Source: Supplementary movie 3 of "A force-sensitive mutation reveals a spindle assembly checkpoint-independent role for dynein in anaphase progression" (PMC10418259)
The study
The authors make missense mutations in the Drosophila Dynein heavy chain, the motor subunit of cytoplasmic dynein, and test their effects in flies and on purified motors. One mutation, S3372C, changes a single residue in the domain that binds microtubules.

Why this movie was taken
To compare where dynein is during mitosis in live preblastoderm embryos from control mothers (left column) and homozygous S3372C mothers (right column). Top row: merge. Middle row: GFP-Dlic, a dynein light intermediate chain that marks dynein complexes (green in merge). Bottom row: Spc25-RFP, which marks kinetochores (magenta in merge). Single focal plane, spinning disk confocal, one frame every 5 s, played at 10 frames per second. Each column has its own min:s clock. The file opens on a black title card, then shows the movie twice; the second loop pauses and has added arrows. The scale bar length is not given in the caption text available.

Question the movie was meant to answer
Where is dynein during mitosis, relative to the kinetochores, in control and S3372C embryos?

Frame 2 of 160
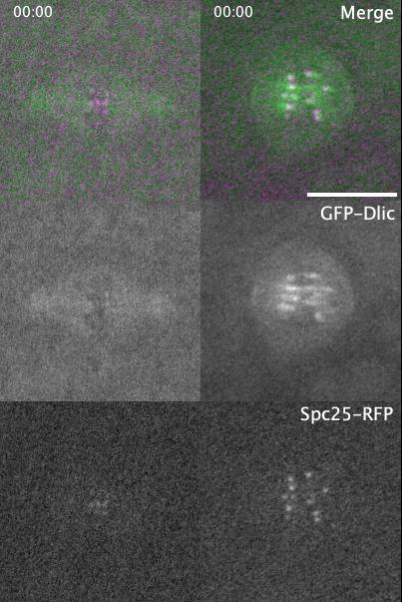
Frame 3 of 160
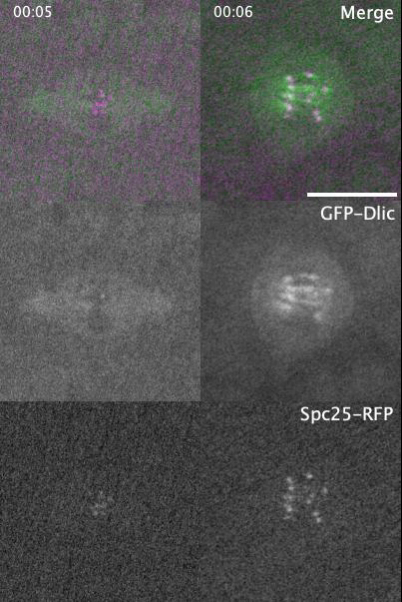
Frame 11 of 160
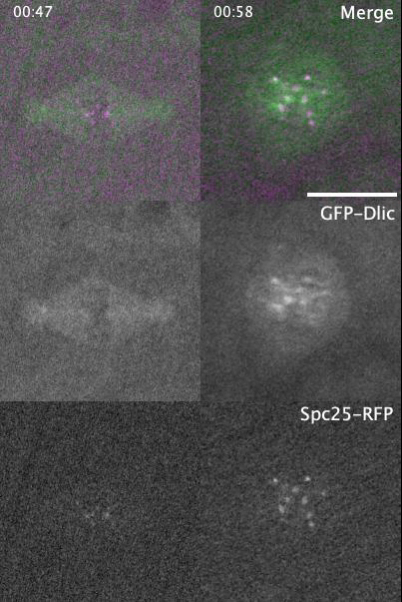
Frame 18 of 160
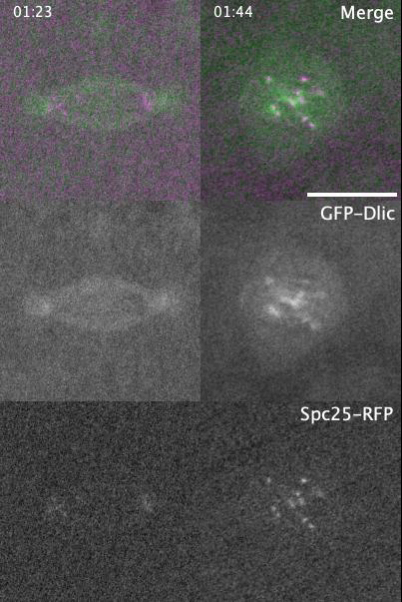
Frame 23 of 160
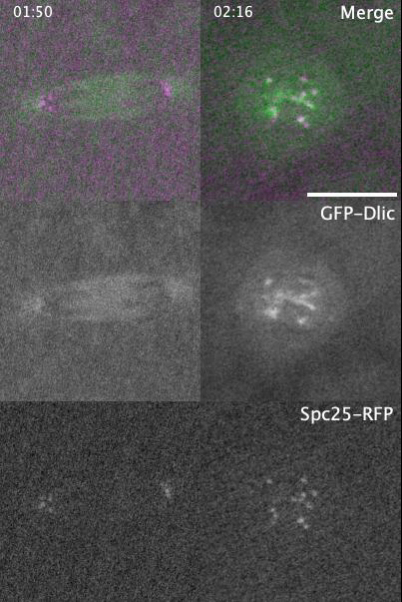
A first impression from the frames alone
Dynein stays on many kinetochores for over six minutes while the mutant never enters anaphase, even when its kinetochores are well aligned. Frames: GFP-Dlic coincides with many Spc25 spots from 0:00 to 6:17 in S3372C, and no poleward separation occurs. The control goes from metaphase to rounded nuclei in about three minutes with only brief kinetochore spots. The most informative interval is about 2:55-3:54, when the mutant kinetochores form two neat columns yet dynein remains and anaphase does not follow. Established: dynein normally carries checkpoint proteins off attached kinetochores. Inference: the microtubule-binding-domain change spares recruitment but blocks departure, leaving the checkpoint on. This is the central contrast of the movie, so it is important but probably what the authors intended to show. Continued loading during an arrest with another cause would look the same.

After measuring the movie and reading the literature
Mutant dynein clings to kinetochores; anaphase never begins
In the one mutant fly-embryo spindle filmed here, dynein stays on most visible kinetochores for six minutes and the chromosomes never part, as the authors reported; but the two neat columns are about three micrometres apart, so they are not an ordinary well-aligned metaphase.

Dynein normally visits kinetochores briefly and carries checkpoint proteins away before anaphase. The first reader saw that in S3372C it never leaves, even when kinetochores look aligned, and inferred that the stuck motor keeps the checkpoint on. What would test the cause, dynein in control embryos arrested by another route and photobleaching, was not found in the paper and cannot be had from this film.

The core observation holds in the one mutant spindle shown. Dlic contrast at Spc25 spots beat a rotated-position null in 59 of 59 frames, and 15 of 21 tracked kinetochores carried clear dynein. Loading was not lower at 2:55-3:54. The control went from 1.2 um to about 14-15 um separation by frame 24; the mutant showed no such movement.

'Well aligned' does not hold. The neat columns are 3.2 um apart, and 3 of 21 tracks, one of them dim, change sides. One isolated pair closes from 3.1 um to a single spot, after which two spots return. I first suspected parted sisters. Most further measurements do not favour that: 223 of 230 mutual nearest pairs lie within 1.6 um, and only two tracks lack a close neighbour most of the time. S3372C kinetochores or chromatin look compact in Figs 7A, S5C, S6A and S6B. Whole chromosomes lying off the equator is likelier, and agrees with the broader chromatin of movie 1. My sister-orientation test failed its own control, and one focal plane cannot settle the matter.

The checkpoint interpretation is not supported as the main cause. The paper reports ectopic dynein in 21 of 21 mutant embryos and 10 of 23 from heterozygous mothers, which have no apparent mitotic defect, so arrest alone does not produce it. Rod still streams away, more slowly, so departure is slowed rather than blocked. Cyclin B persists, which fits an active checkpoint, yet removing Mad2 leaves most spindles in metaphase and raises telophase only from 0.8% to 14.3%. The journal version says Rod loss does not rescue either. The authors propose a load-sensitive motor and a further role at anaphase; that link inside the spindle is inferred.

The assigned finding is therefore the authors' own, and its inference one they tested and largely set aside. What neither version appears to discuss is the wide spacing in this spindle. Scattering after long metaphase arrest is known in human cells, while arrested fly embryos kept cohesion for 20 minutes.

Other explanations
1. Checkpoint left on by failed departure (first reader). For: Cyclin B persists; Rod accumulates and streams slowly. Against: Mad2 loss leaves most spindles arrested, Rod loss likewise. As main cause 0.08; minor part possible.
2. Loading is only a result of arrest. For: heterozygous loading is weaker and in 10/23. Against: it occurs without arrest. Sole cause 0.07.
3. (about the wide columns) Sisters overstretched or parted. For: 3.0-3.5 um gap; 3/21 crossing tracks; top-left kinetochore has no detected neighbour within 1.7 um in 40 of 58 frames; movie 1 chromatin spread along the axis 1.36-2.05 um SD against 0.57-0.62 (mutant spindle mask is wider). Against: 18 of 21 tracks have no neighbour-free majority at 1.7 um (only tracks 3 and 5 do, track 0 in 18/41), and 223 of 230 mutual nearest pairs lie within 1.6 um, median 1.03. S3372C spindles in Figs 7A, S5C, S6A and S6B look compact. About 0.2.
4. (about the wide columns) Whole chromosomes sit off the equator, sisters side by side within a column. For: the close pairs above; 108 of 223 transverse and only 36 axial. Against: isolated top pair. The orientation test is not decisive: in the control, where sisters face the poles, it also gave 9 transverse and 4 axial of 13, i.e. it links neighbouring chromosomes. About 0.6; hidden sisters out of plane or other, 0.2.
5. Artefact (drift, focus, bleed-through, repeated frames) for the main finding: below 0.03.

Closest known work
Nearest: PMC10418259 (source, opened) reports the same loading and arrest and tests the checkpoint; nothing of the assigned finding is new beyond it. Left over: the column spacing and crossings in this one spindle.
PMC11215527 (journal version, opened in passages): same result, Dlic quantified at equator versus poles, Mad2 allele validated by colchicine, Rod loss also tested.
PMC3149067 (opened in passages): nearest for the left-over part. HeLa cells held in metaphase by five routes, including a Spindly mutant, show overstretched sisters, then uncoordinated cohesion loss and scattering. Differs: human cells, 44-360 min, no dynein imaging in the passages read.
PMC6168270 (opened in passages): fly embryos arrested with dominant-negative UbcH10 show no cohesion fatigue in 20 min with full cohesin; large cohesin loss gives misalignment and centromere oscillation. Same tissue, artificial cohesin cleavage.
PMC4956306 (opened in passages): human LIC2 depletion, metaphase arrest with active checkpoint and stretched kinetochores; a depletion, checkpoint-linked.

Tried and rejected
Unpaired-sister test by neighbour distance: mostly against my reading (223 of 230 mutual pairs within 1.6 um; only tracks 3 and 5 of 21 lack a neighbour within 1.7 um for most of their length). Sister-orientation test: failed its control, 9 transverse and 4 axial of 13 in normal metaphase. Movie 4 peak spacing: failed on noise, including in the control; its kymographs show persistent Rod but no clear crossing. Control separation from all spots: spoiled by noise once Spc25 fades, replaced by strong spots. Channel correlation as bleed-through test: indecisive, mean 0.43. Second loop as replicate: rejected. Absolute GFP comparison between panels: rejected, display scaling unknown.

